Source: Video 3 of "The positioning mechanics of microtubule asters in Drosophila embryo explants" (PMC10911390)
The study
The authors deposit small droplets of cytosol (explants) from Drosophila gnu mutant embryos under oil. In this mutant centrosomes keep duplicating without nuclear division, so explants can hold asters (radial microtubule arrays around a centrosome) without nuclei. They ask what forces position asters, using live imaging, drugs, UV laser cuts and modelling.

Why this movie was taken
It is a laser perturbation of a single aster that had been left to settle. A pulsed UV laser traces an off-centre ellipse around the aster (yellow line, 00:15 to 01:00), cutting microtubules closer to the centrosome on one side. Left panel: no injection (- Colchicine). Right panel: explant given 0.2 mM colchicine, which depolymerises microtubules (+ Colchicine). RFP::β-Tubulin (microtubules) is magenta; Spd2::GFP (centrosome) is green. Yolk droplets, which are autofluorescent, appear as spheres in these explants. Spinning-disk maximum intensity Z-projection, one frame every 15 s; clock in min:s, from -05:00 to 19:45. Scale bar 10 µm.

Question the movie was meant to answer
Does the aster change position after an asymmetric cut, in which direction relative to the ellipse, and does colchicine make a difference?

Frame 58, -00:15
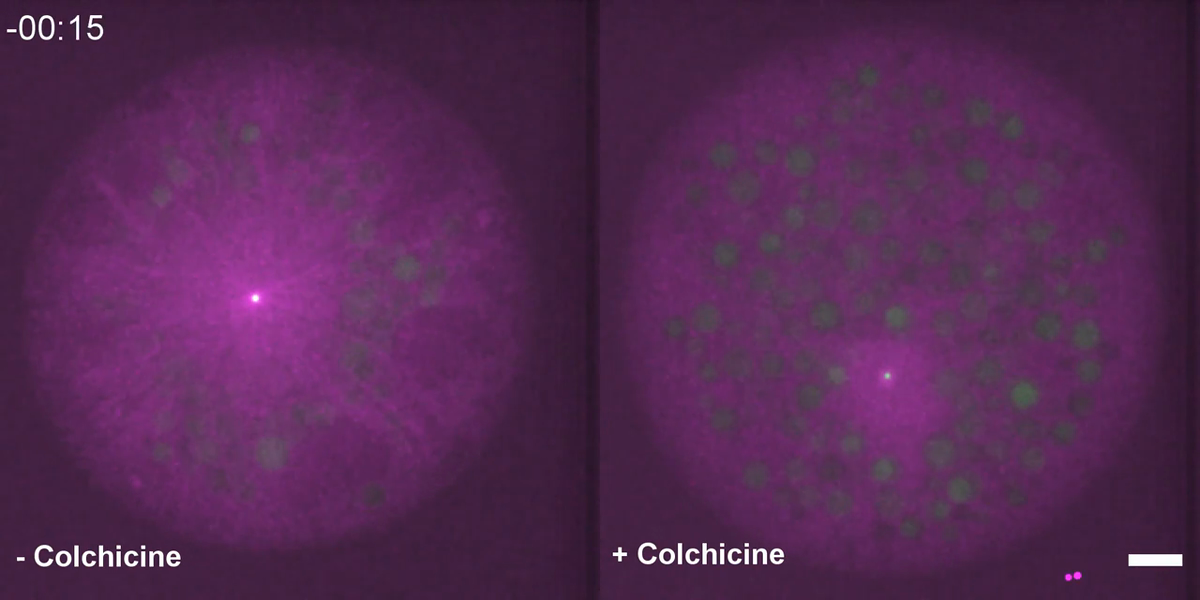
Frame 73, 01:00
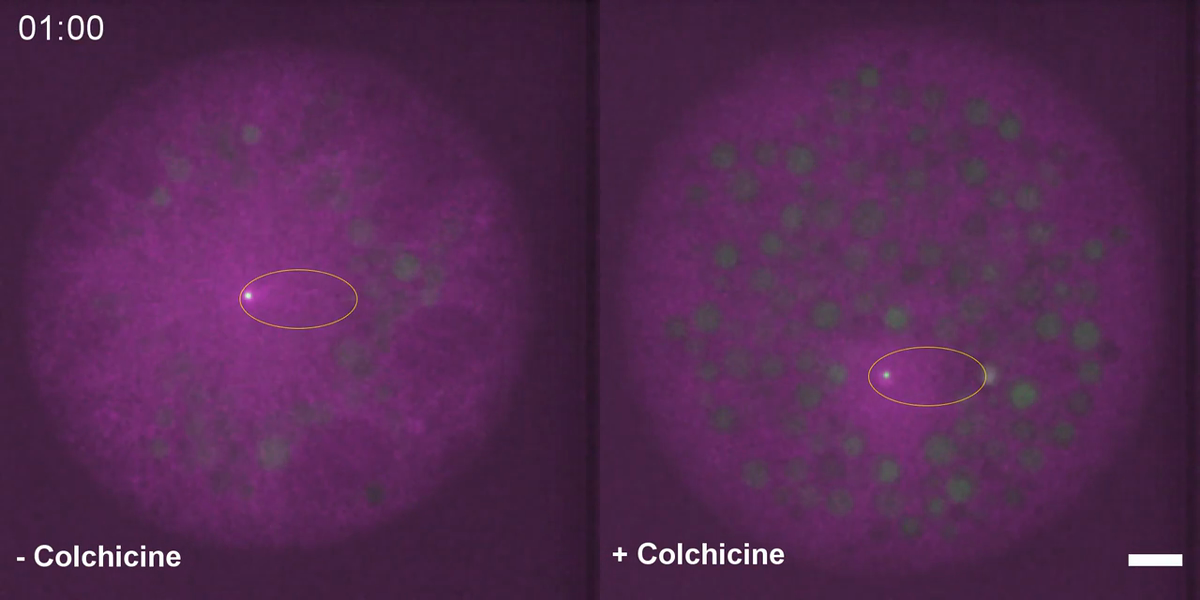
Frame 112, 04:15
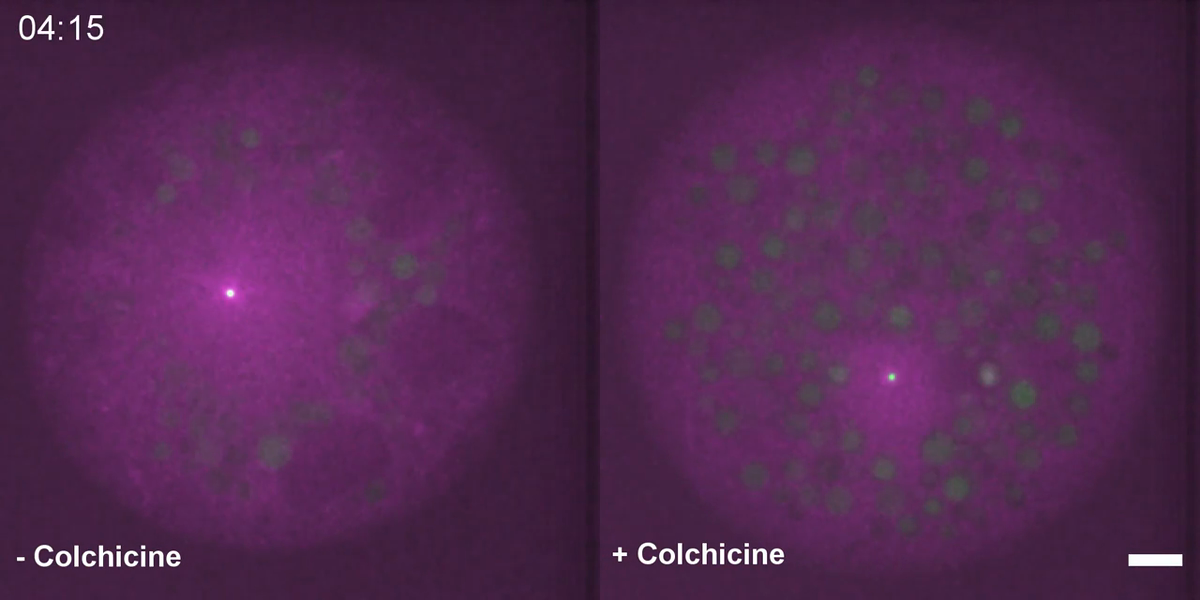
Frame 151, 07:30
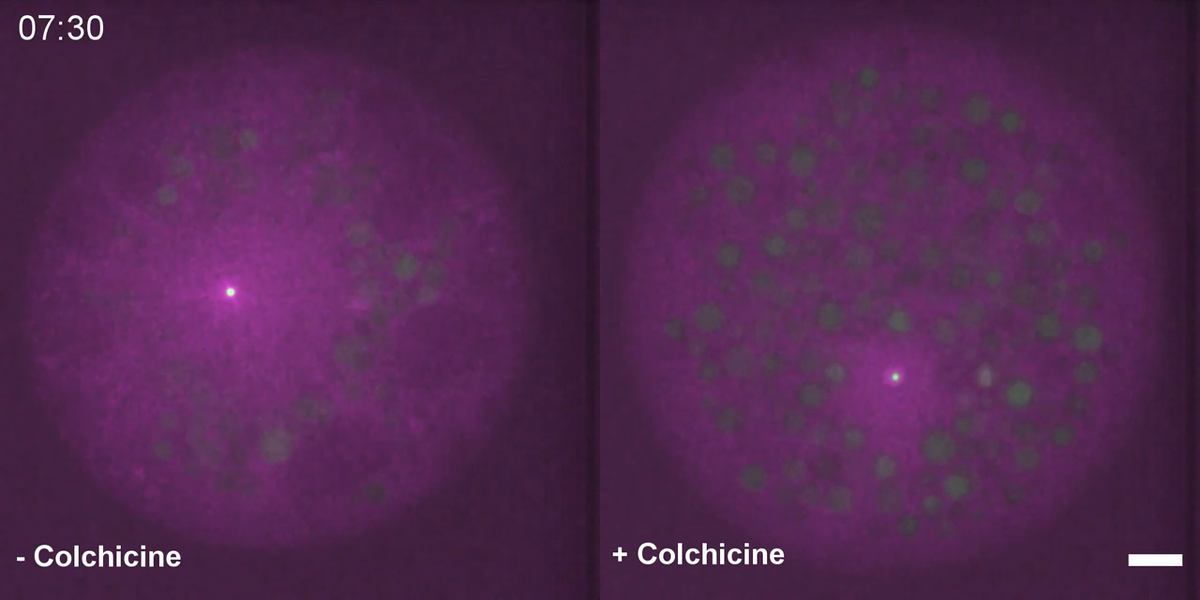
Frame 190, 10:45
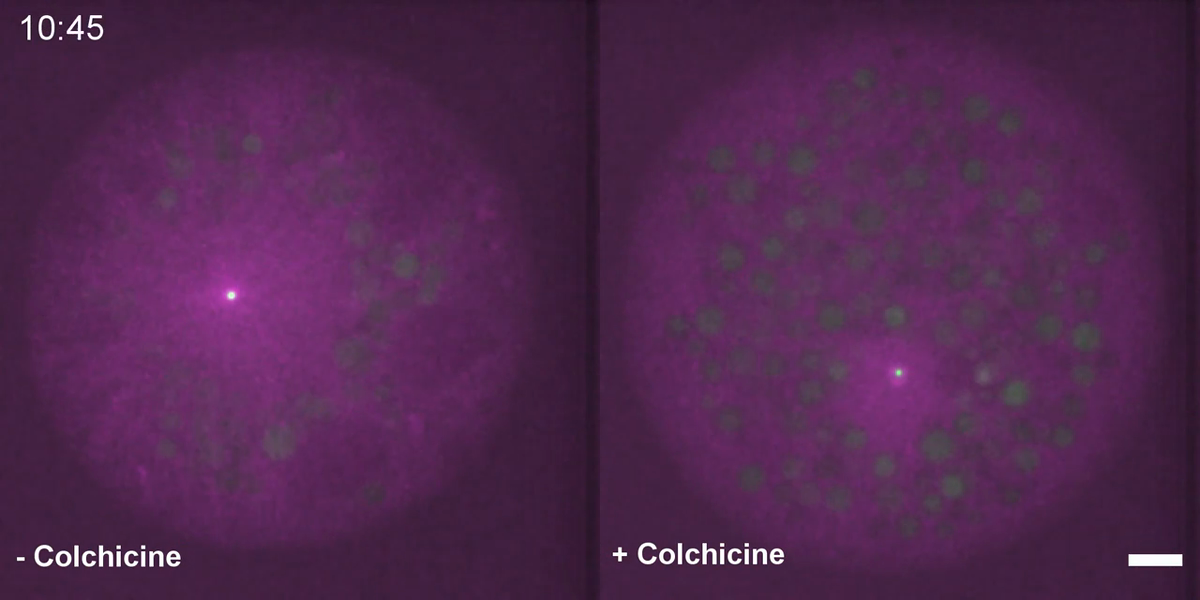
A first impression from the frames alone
Without a visible array, the colchicine centrosome crosses its own halo, possibly toward the halo's middle. Seen: the Spd2 focus drifts nearly 4 µm by the end, while the halo and most neighbouring yolk move much less. The centrosome starts nearer one flank of the halo and ends closer to its middle. Established: colchicine blocks tubulin assembly, so a long array should not drive this. Inference: if the halo were short microtubules anchored at the centrosome, the two should move together. The halo may instead be a separate cytoplasmic domain, with the centrosome centring in it, moved by residual microtubules, actin or local flow. This also shows that the colchicine control is not motionless.

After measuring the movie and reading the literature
A drugged centrosome drifts through its tubulin cloud
In one fly-egg droplet treated with a microtubule-blocking drug, the centrosome slowly crossed the left-right midline of the almost stationary tubulin-rich, yolk-poor cloud around it, and ended no nearer to the cloud's centre than before.

What could not be tested comes first. No movie labels actin, growing microtubule ends or tracers inside the halo, so the force and the halo's make-up stay unknown. Repetition is weak: the uncoupling is clear in one of two colchicine explants and mixed in the other.

The first reader saw the centrosome shift while the tubulin glow around it did not, and suggested centring. The first half holds; the second does not.

After the cut the Spd2 focus moved 3.7 µm right. The halo centroid, measured four ways without the bright core, moved 0.2-0.7 µm right; a shifted image shows that a moving halo would have read about 3 µm. Splitting the halo into static and centrosome-centred parts gives the sharpest answer. Only 8% of the excess tubulin at 3-10 µm travels with the centrosome, against 71% in a synthetic moving halo and 0% in a static one. The separation is not complete: along the centrosome's row both halo edges shifted about 1 µm right. None of 118 yolk granules moved as far as the centrosome, which argues against stage drift and rigid tilt, though not against a shear at the centrosome's own depth.

The path does not end at the halo's middle. The centrosome was level between left and right edges near frame 121, then continued, and its total offset was 2.6 µm before and 3.2 µm after. Nor did the laser simply start the motion, because similar rightward speed existed beforehand. Against that, the paper's eight-explant mean shows little motion before the cut.

In Video 2 the two centrosomes each moved about 2.2 µm towards one another while the halo centroid moved 0.4 µm. Opposed motions cancel in a centroid and the fastest yolk moved 3.3 µm, so this is only consistent. One centrosome approached the halo's centre and one left it.

Yolk near the halo drifts inward by 0.71 µm, compatible with weak contraction, but extrapolated yolk flow predicts about 0.1 µm of rightward motion at the centrosome rather than 3.9. Local flow inside the halo, for which one contaminated texture test hints, and residual short microtubules both remain open.

The paper reports the drift itself: Figure 4E plots it for eight explants, and the text credits a weak hydrodynamic effect from contractile sources. I did not find the comparison with halo and yolk in the text, in Figures 1-4, or in papers searched. The nearest outside precedent concerns aggregates centring in contracting Xenopus extract droplets. What is left as new is small and rests on one explant.

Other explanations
1. Centring in the halo (first reader). For: crosses the midline in x; in Video 2 one of two centrosomes gets nearer to the centroid. Against: overshoots to +2.3 µm, total offset not reduced; the other Video 2 centrosome moves away. 7%.
2. Response to the laser cut or scar. For: net motion lies along the ellipse axis, and the paper's n = 8 mean starts only after the cut. Against: similar +x speed before the cut, brief reversal during it; hit granule moved only about 0.5 µm left. 25% as a contributor to direction.
3. Stage drift or tilt. Against: 118 granules and the boundary do not share it. A shear limited to the centrosome's depth cannot be excluded in a projection. 5%.
4. Residual microtubules. For: 8% of the halo does co-move, row edges shift about 1 µm, and tubulin falls smoothly from the centrosome; Methods leave open whether 0.2 mM is the injected or final dose, with 1:10 dilution. Against: no visible array. 35%.
5. Bulk actomyosin flow (authors' suggestion). For: inward yolk drift. Against: extrapolated flow too small in x, with a blind spot in the halo. A texture test gave a weak rightward shift (correlation 0.21-0.26) contaminated by centrosome glow; taken at face value it favours local flow.
6. Bleaching or threshold bias. Against: four definitions, synthetic tests, and a brightness-scaled decomposition. 4%.

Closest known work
- PMC10911390 (source, opened) is the nearest. Same: slow rightward centrosome drift under colchicine, n = 8, with an actomyosin suggestion. Left as new: in one explant, the drift is relative to the halo and to local yolk.
- PMC7173961 (passages opened; likely the 'Kinneret' citation, by inference): an aggregate at an actomyosin contraction centre is centred in Xenopus extract droplets by Darcy friction, unaffected by nocodazole. Same: microtubule-independent positioning in extract. Differs: droplet centre, no centrosome against a halo.
- PMC7759381 (abstract; drug-term search gave no match): asters, organelles and F-actin co-move in frog extract; here the centrosome moves relative to its surroundings.
- PMC7295813 (abstract only): actomyosin positions clusters in extract droplets.
- PMC7348834 (abstract only): review of centrosome centring.

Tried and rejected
- Texture correlation at 4-8 µm: weak rightward shift, contaminated by centrosome glow; flow inside the halo stays unmeasured.
- Drug-free panel of this movie as positive control: aster fills the explant and early track points were mislocated; not used.
- Video 1 control: halo moves 31 px for a 75 px centrosome move starting at the boundary, so qualitative only.
- Video 2 yolk test: did not set the centrosomes outside the yolk range; earlier use of the pair's midpoint as support is withdrawn, since midpoint and halo both moved about 0.4 µm after frame 31.
- Centring on the explant centre: distance stays near 14.5 µm (inferred).
- Searches for a colchicine-resistant tubulin domain round fly centrosomes gave no direct match.

